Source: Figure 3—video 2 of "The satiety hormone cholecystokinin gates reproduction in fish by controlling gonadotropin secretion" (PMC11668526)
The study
The authors use calcium imaging in adult transgenic zebrafish to ask which brain peptides act on two separate pituitary cell types, those making luteinizing hormone (LH) and those making follicle-stimulating hormone (FSH).

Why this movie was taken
It is a basal recording, with no stimulus, from an ex vivo preparation: a dissected head, pituitary exposed from below and still connected to the brain, perfused with artificial cerebrospinal fluid. Both cell types express the red calcium sensor RCaMP2; FSH cells also express GFP. Left panel: reference overlay of the red channel (magenta) and GFP (green), so FSH cells look green to white and LH cells magenta only. Right panel: the time-lapse, apparently RCaMP2 signal in false colour (dark blue low, yellow-white high; no colour key given). Confocal, stated as 4 Hz and 2500 frames; this file has fewer frames, and its printed clock runs 00:01 to 08:46 min:sec. The scale bar is printed "10 mm", presumably 10 µm.

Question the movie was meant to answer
Without stimulation, does calcium signal change over time in these cells, in which ones, and how do the cells compare in timing?

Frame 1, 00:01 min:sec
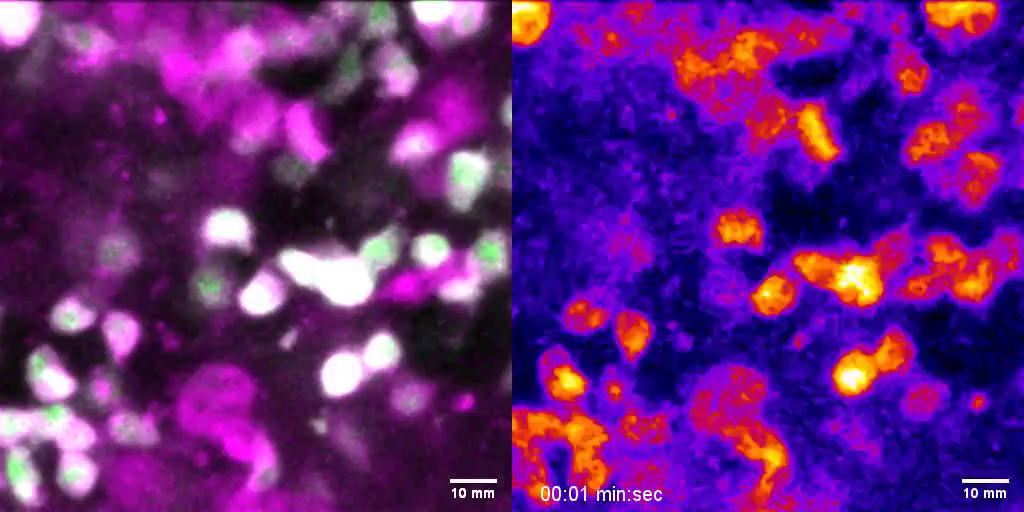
This is the gonadotroph population of an adult zebrafish pituitary, where LH and FSH are made by separate cells rather than together as in many mammalian gonadotrophs. In teleosts, brain axons enter the gland directly, and their peptides can act on receptors that raise cytosolic calcium in these endocrine cells, a trigger for exocytosis of stored hormone. With the brain connection kept and no stimulus added, the recording asks what calcium activity arises from the cells themselves or from residual brain input. Earlier work found dye passing between neighbouring LH cells in zebrafish, and gap-junction blockers abolished GnRH-driven LH but not FSH release in tilapia (PMC4815020), making relative timing informative.

In the reference overlay, GFP-marked FSH cells are mostly compact and rounded, alone or in small clusters, while RCaMP2-only LH cells include an elongated cell and more continuous groups. Dark gaps probably hold unlabelled endocrine cells, vessels or nerve terminals.

At the start, RCaMP2 signal is uneven: strongest in a few FSH cells, including an abutting cluster, fairly high in the elongated LH cell, and moderate in many others of both types. One frame cannot separate high resting calcium from greater sensor expression or better focus, so only later changes within each cell will reveal activity.

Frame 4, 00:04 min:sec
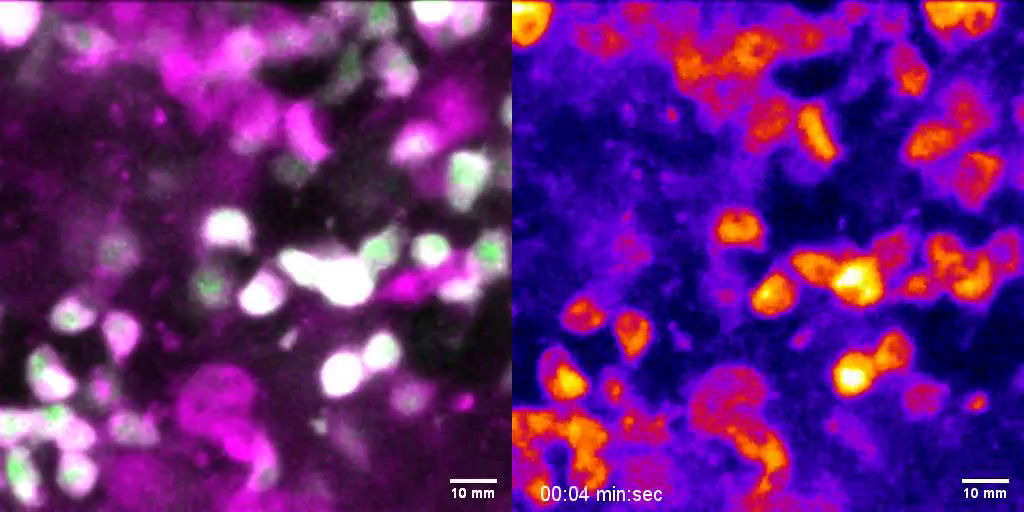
No gonadotroph starts a calcium transient in these three seconds, but two sites are already coming down from raised calcium. RCaMP2 in the elongated LH cell and at the lower end of the curved LH-rich group is slightly lower at 00:04 than at 00:01, while the bright FSH cells and most dimmer cells keep nearly the same level and rank order. No rise passes from one cell to its neighbours. The smoother cell interiors come from less image grain, not from calcium spreading through the cytoplasm.

The steady ranking of the other cells fits stable differences in sensor content, focus or resting calcium, which still cannot be told apart. A bright FSH cell is therefore not necessarily an active one. In other pituitary endocrine cells, spontaneous electrical activity can produce calcium rises separated by seconds to minutes, so this short stretch does not show that the cells are silent, and it says nothing yet about coupling among LH cells.

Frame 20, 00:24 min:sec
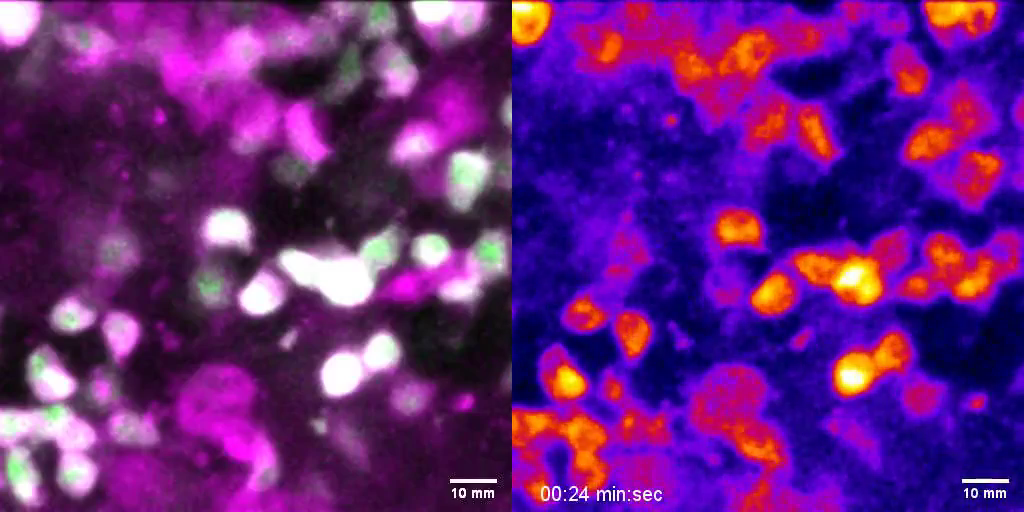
A calcium rise now begins in one cell on its own. Near the upper edge of the field, a cell whose pale overlay suggests GFP, so probably an FSH cell, holds a moderate RCaMP2 level until about 00:21, then brightens modestly through its centre by 00:24. Its neighbours do not rise with it. That fits a cell-autonomous onset, perhaps calcium entry during spontaneous firing or release from internal stores, though residual brain input to this one cell is possible. Only the start of the rise is visible, so its duration is unknown.

The elongated LH cell and the lower end of the curved LH-rich group both dim clearly and smoothly over the first 15 to 20 seconds, then level off. Most bright FSH cells hold steady, which argues against uniform bleaching. Both sites were probably clearing calcium from events that began before the recording, so their opening levels were not baselines. The tip of the curved group carries some GFP in the overlay, so only the elongated cell is clearly LH. No coordinated LH rise has appeared.

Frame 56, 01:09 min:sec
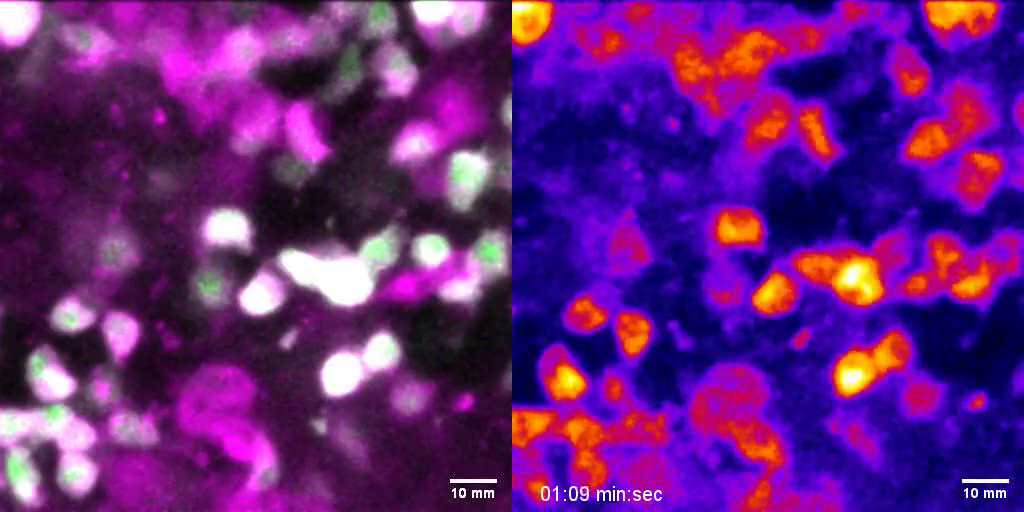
The probable FSH cell near the upper edge now clears its calcium load: its RCaMP2 signal is still raised at 00:32, fades over roughly the next 15 to 20 seconds, and stays low through 01:09. Its neighbours do not take over the rise, so this looks like a single slow transient confined to one cell. The gradual fall probably reflects pumping of calcium out of the cell or back into stores, after entry or release has slowed.

A second FSH cell, the GFP-positive one in the upper-left corner, fires briefly and weakly near 00:49 and recovers over several seconds. It comes after the first cell has nearly recovered, so nothing links the two events.

The elongated LH cell holds at its lower level, consistent with a settled baseline. The slight brightening of the cell beside it is part of a slow drift shared by many cells, some brightening and some dimming, so a focus change is more likely than an LH event. Unstimulated activity over the first minute is sparse and not visibly synchronised.

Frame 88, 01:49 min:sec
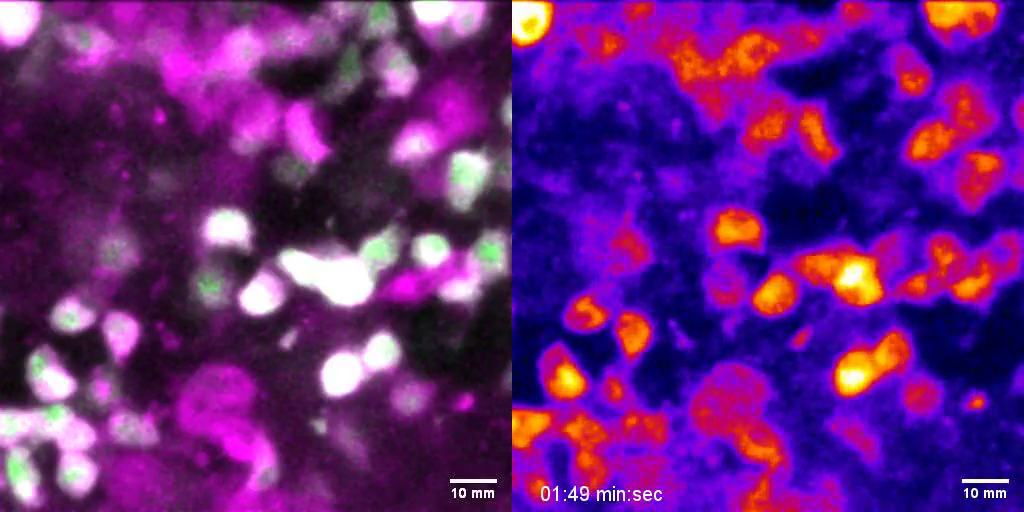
Individual gonadotrophs now fire calcium transients in turn, each at its own time. The largest is in the central FSH cluster: within about two seconds, by 01:16, a rounded region between the elongated member and its bright partner saturates the display, then RCaMP2 falls gradually to near its starting level by about 01:45. A fast rise and slower decay fits brief calcium entry or store release followed by pumping out. The elongated member's far end does not rise, so the source is probably a further GFP-positive cell overlapping the two.

From about 01:25 the lower end of the curved LH-rich group brightens without the rest of the group and is down by 01:36; its paler tip leaves the cell type uncertain. A dim, poorly focused patch beside a weakly GFP-positive cell rises and peaks near 01:33. The FSH cell in the upper-left corner fires again from about 01:41, more strongly than at 00:49. These scattered onsets argue against a shared brain-derived trigger, and most LH cells remain quiet.

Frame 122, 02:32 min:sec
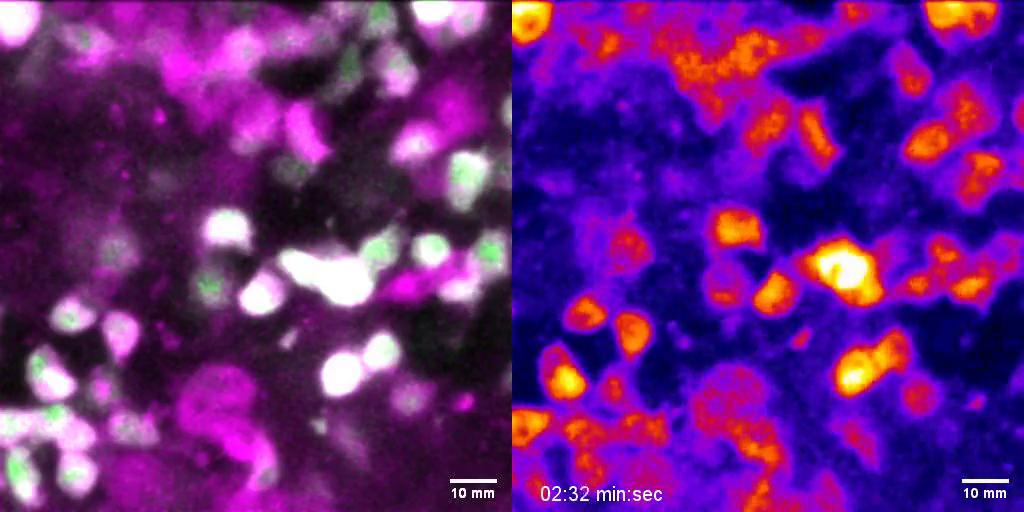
FSH cells supply nearly all the obvious activity in this interval, and one event involves adjacent cells together. At the lower-left edge of the field a strongly GFP-positive cell that showed little RCaMP2 signal at 01:49 brightens by 01:52, and the FSH cell just above it follows one to two seconds later, by 01:54. Both fall over roughly the next ten to fifteen seconds. The short, ordered delay could reflect electrical coupling, a locally released signal or common residual input with different onset. The FSH cell in the upper-left corner meanwhile recovers from its rise.

The central FSH cluster stays near baseline until about 02:28, then the same rounded region that fired at 01:16 becomes very bright by 02:31, while the elongated member's far end changes little. This is a repeat at one site about 75 seconds later, which strengthens the idea of a separate cell with recurrent spontaneous activity overlapping the pair.

The elongated LH cell and the LH-rich groups stay nearly steady, with no shared LH transient visible.

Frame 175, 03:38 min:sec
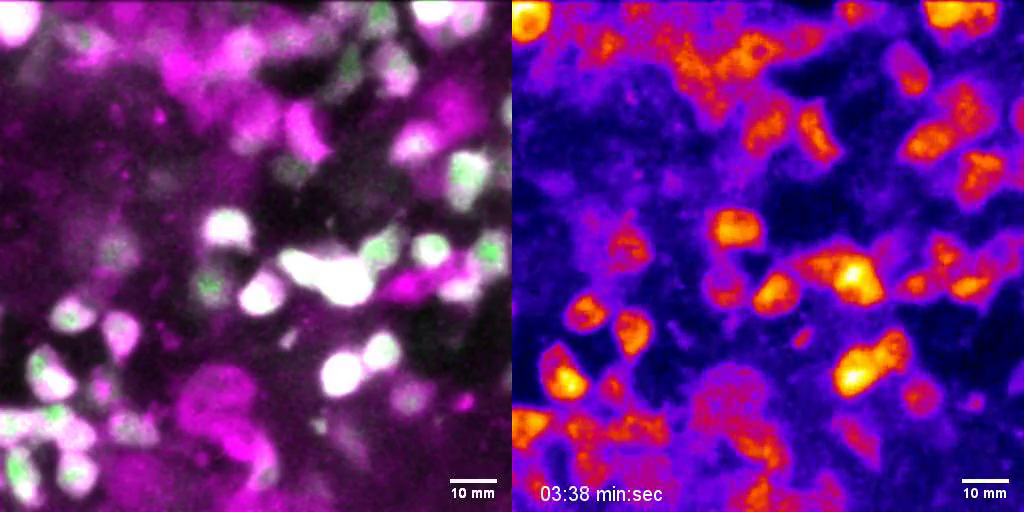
An FSH cell now repeats its own calcium transient. The GFP-positive cell in the upper-left corner fires again from about 02:37, saturates the display until near 03:00, then fades to its earlier level by about 03:20. After its rises at 00:49 and 01:41 this is the third, each larger and longer than the last and 50 to 60 seconds apart. That suggests recurrent spontaneous activity, perhaps intermittent electrical bursting or cycles of store release, although three events hardly establish a rhythm and residual brain input remains possible.

The central site, by contrast, loses half its rise within about four seconds and is at baseline by about 02:50, much faster than after its 01:16 event. One cell can therefore carry calcium loads of very different length, probably set by how long entry or release continues. Its fall overlaps the corner cell's rise, but no cell between them joins in, so nothing suggests a travelling signal.

The lower tip of the curved group gives a small, brief rise near 02:36. The elongated LH cell and the rest of the LH-rich groups stay nearly flat. Visible activity remains sparse and mainly in FSH cells.

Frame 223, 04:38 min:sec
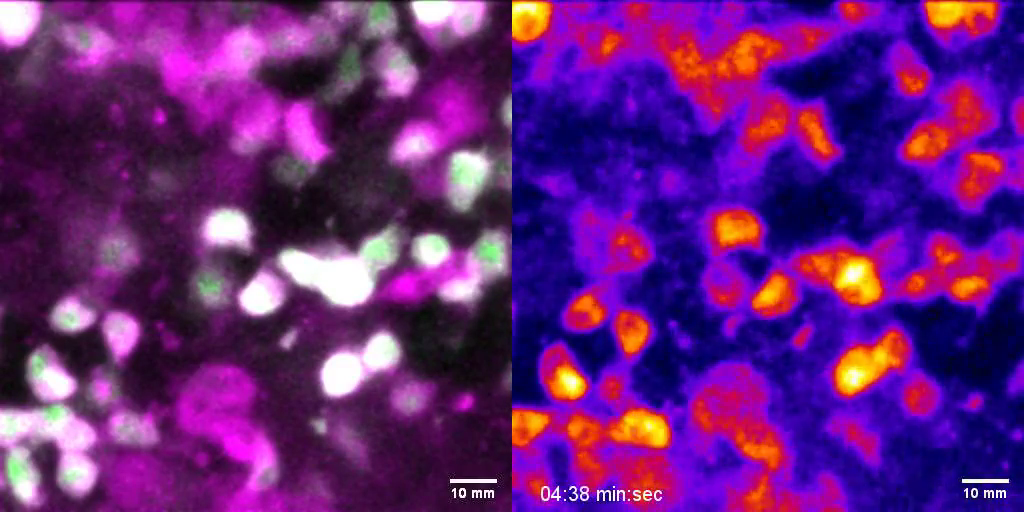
Gonadotrophs keep firing separately, and the calcium load lasts very different times from cell to cell. A GFP-positive FSH cell toward the lower left is at its usual level at 03:48, saturates the display by 03:58, then declines slowly and is nearly recovered by 04:38. Its abrupt rise and roughly 40-second tail outlast the central cluster's second event, probably reflecting prolonged entry or store release, or slower clearance.

The lower of the two edge FSH cells that fired in sequence near 01:52 fires again by 04:12, this time without its partner. Any coupling between them is therefore not strong enough to recruit the partner every time.

The dim patch beside the weakly GFP-positive cell, which rose near 01:33, fires again by 04:27 and is nearly down by 04:38; its cell type remains unclear. By 04:38 a pale, probable FSH cell just below the first responder has begun its own rise. It lags by about 40 seconds, and the small cell between them stays flat, which argues against direct spread. The elongated LH cell and LH-rich groups show no clear transient.

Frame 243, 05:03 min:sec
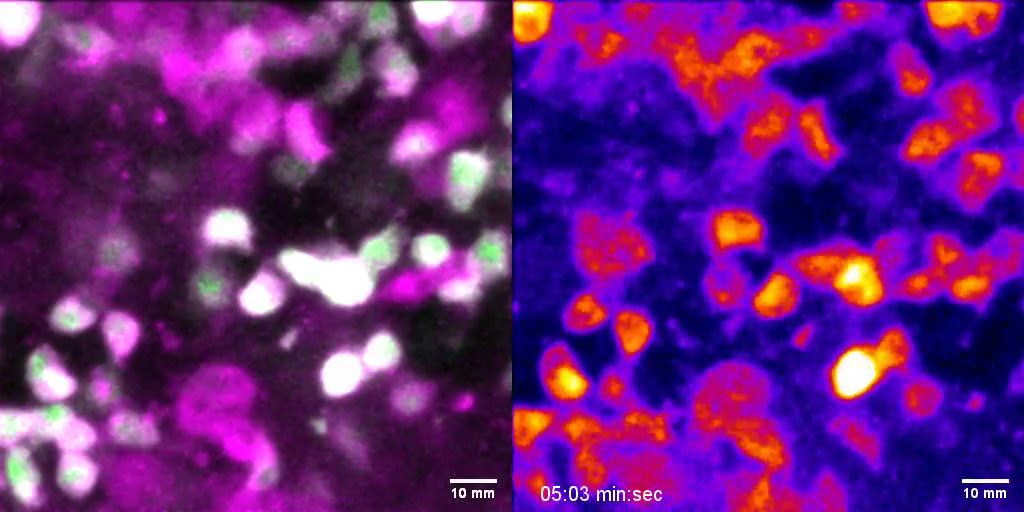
One of the steadily bright FSH cells now fires, after holding nearly constant for almost five minutes. It is one of an abutting pair of FSH cells below the central cluster. Its RCaMP2 signal jumps between 04:54 and 04:59 and still saturates the display at 05:03, so its peak is hidden. The jump shows that its sensor still had room to respond, so its long steadiness probably reflected stable calcium rather than a sensor already full. Its touching partner barely changes, which argues against strong calcium coupling within this pair.

The pale, probable FSH cell at lower left, which began rising by 04:38, falls by 04:47 and is near baseline by about 04:54. It clears faster than its earlier-firing neighbour, probably because less calcium entered or release was briefer.

The dim patch of uncertain type rises again at 05:03, about 35 seconds after its last event but over three minutes after its first visible one, so its recurrence looks irregular. LH-rich groups show no clear shared transient.

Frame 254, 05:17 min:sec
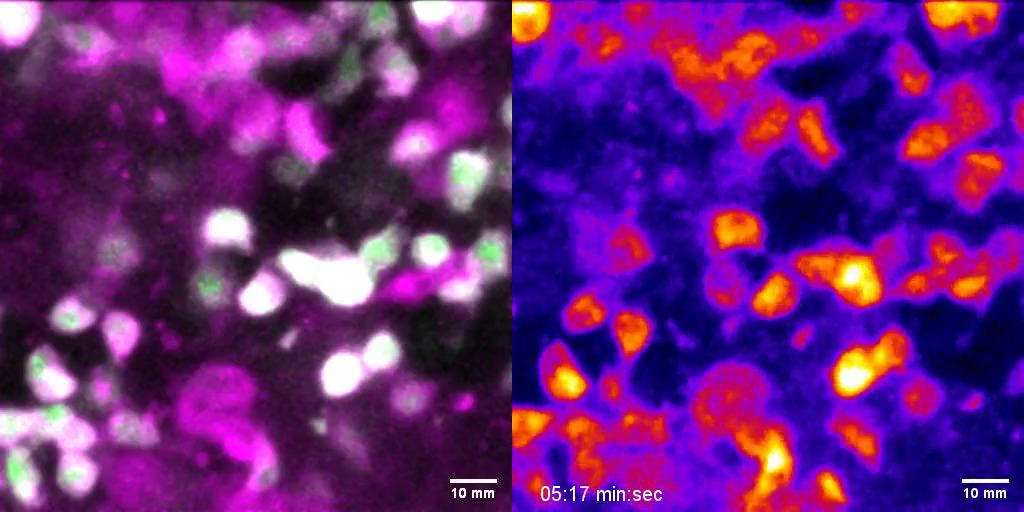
Several separated cells now raise calcium together, after minutes of mostly solitary firing. At about 05:16 the lower end of the curved LH-rich group and a third, small cell at the lower edge of the field brighten within about a second of each other, and a dim elongated cell to the right follows about a second later. Near-synchrony across gaps suggests common residual input, a local paracrine signal or coupling through cells outside the focal plane, although coincidence is possible. The paler tip and weak overlay signal in the other two leave their types uncertain, so this is not yet a coordinated LH event.

The upper part of the curved group, which is RCaMP2-only and so probably LH, behaves differently: it rises modestly from about 05:03 to a peak near 05:08 and is fading before its lower end fires. This is a weak, slow LH rise, and calcium does not climb through the whole group at once.

The FSH cell that fired just before 05:03 clears calcium gradually and remains raised, without its touching partner firing comparably. The dim patch recovers within about six seconds, so its calcium load is much briefer.

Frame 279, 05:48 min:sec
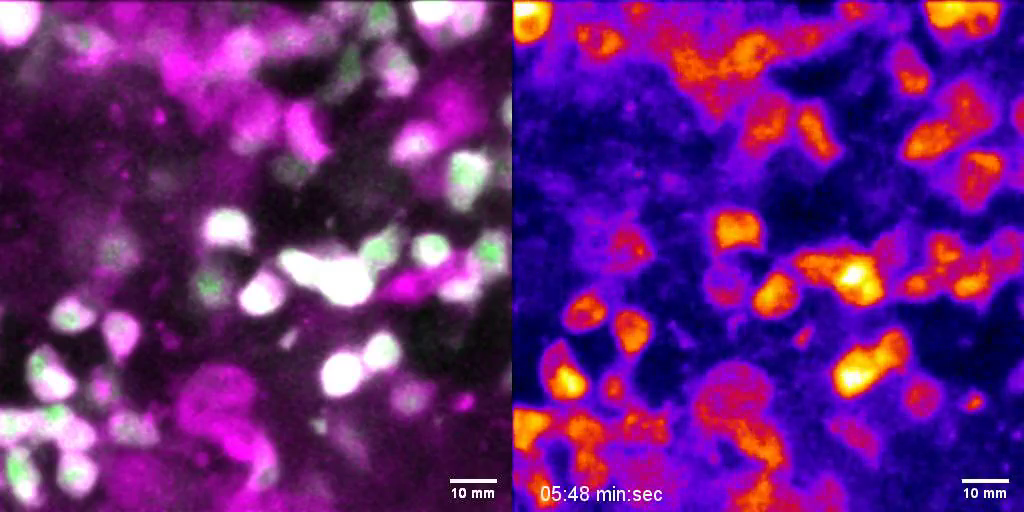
The three cells that rose together now also clear their calcium over a similar period. By about 05:38 RCaMP2 is back near its resting level in the lower end of the curved LH-rich group, the dim elongated cell and the cell at the lower edge. The elongated cell still holds its rise at 05:22, when the other two are already falling, so recovery is not identical. A brief shared trigger followed by separate clearance in each cell would fit, but one event cannot exclude coincidence. The upper curved group does not rise with them, which argues against strong coupling along the group.

Solitary firing then resumes. The probable FSH cell near the upper edge that fired at 00:24 fires again, far more strongly, peaking near 05:40 and fading by 05:48, while its neighbours stay flat. The bright FSH cell of the lower pair continues its slow decline toward its earlier level. A small RCaMP2-only profile to its right, perhaps part of an LH cell, rises weakly near 05:25 and begins another rise by 05:48.

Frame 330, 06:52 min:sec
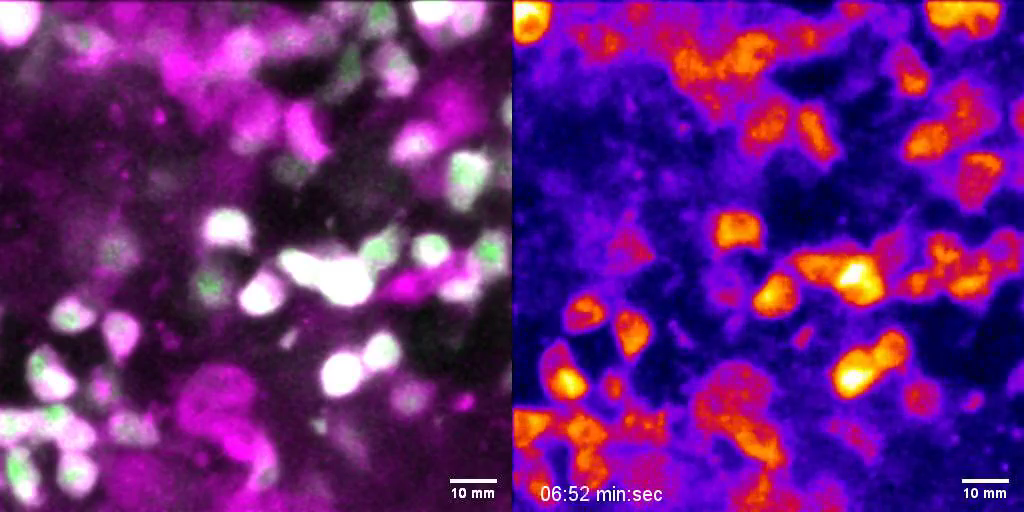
The elongated LH cell now fires a strong calcium transient of its own, the clearest so far in this cell type. Its RCaMP2 signal leaves rest at about 06:03, peaks along its whole length near 06:06, and falls back over the next 20 seconds. The cell beside it and the LH-rich group above stay flat, so calcium does not spread visibly through any gap-junction network there. Coupling may be too weak at rest, or one cell's activity may be too small to recruit the others. A faint, weakly GFP-positive profile tucked under its lower end brightens a second or two later. That profile has also brightened when the LH cell was quiet, so this could be its own activity or blur from its neighbour.

This recovery resembles the same cell's opening decline, supporting the idea that the movie began on the tail of an earlier transient.

The small RCaMP2-only profile completes its rise near 05:53, recovers by about 06:06, and rises again to about 06:17, so it is recurrently active and perhaps also LH. The upper-edge FSH cell finishes recovering, and no FSH cell shows a new large event.

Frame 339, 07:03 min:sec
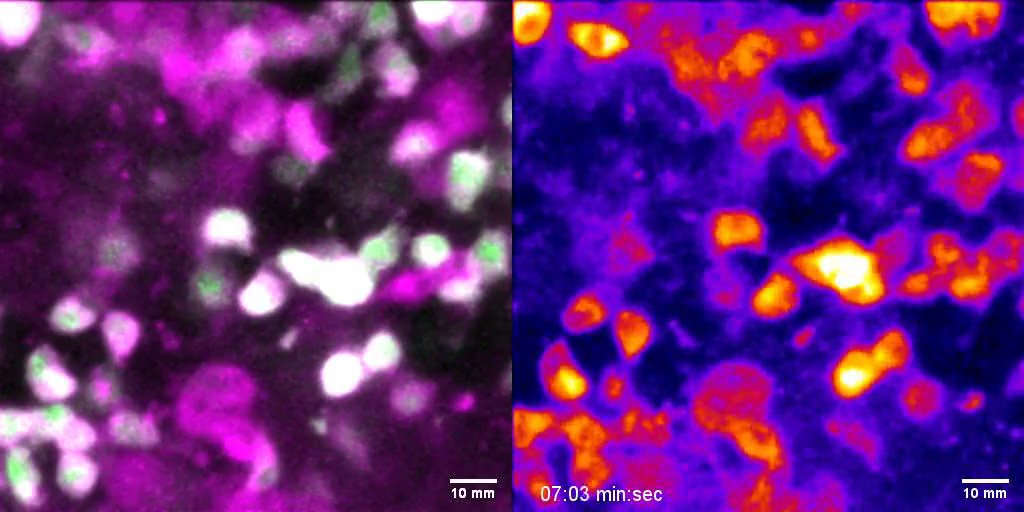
The central FSH cluster fires again, in the same place as at 01:16 and 02:31. RCaMP2 holds steady until 06:57, then by 06:59 the rounded region between its two members saturates the display, while the elongated member's far tip stays much dimmer. A third rise confined to this spot strengthens the idea that a further cell overlaps the pair, with its own recurrent but irregular activity: the gaps are about one and a quarter and four and a half minutes. The signal shrinks only slightly by 07:03, so clearance has just begun.

About two seconds later, by 07:01, the probable FSH cell near the upper edge that fired at 00:24 and 05:40 rises abruptly and is still bright at 07:03, with a dimmer centre that is probably its nucleus. The two cells are far apart and the cells between them stay flat, so a chance overlap of independent firing is as plausible as shared input. The elongated LH cell and the LH-rich groups remain quiet, so LH activity is still rare and not visibly coordinated.

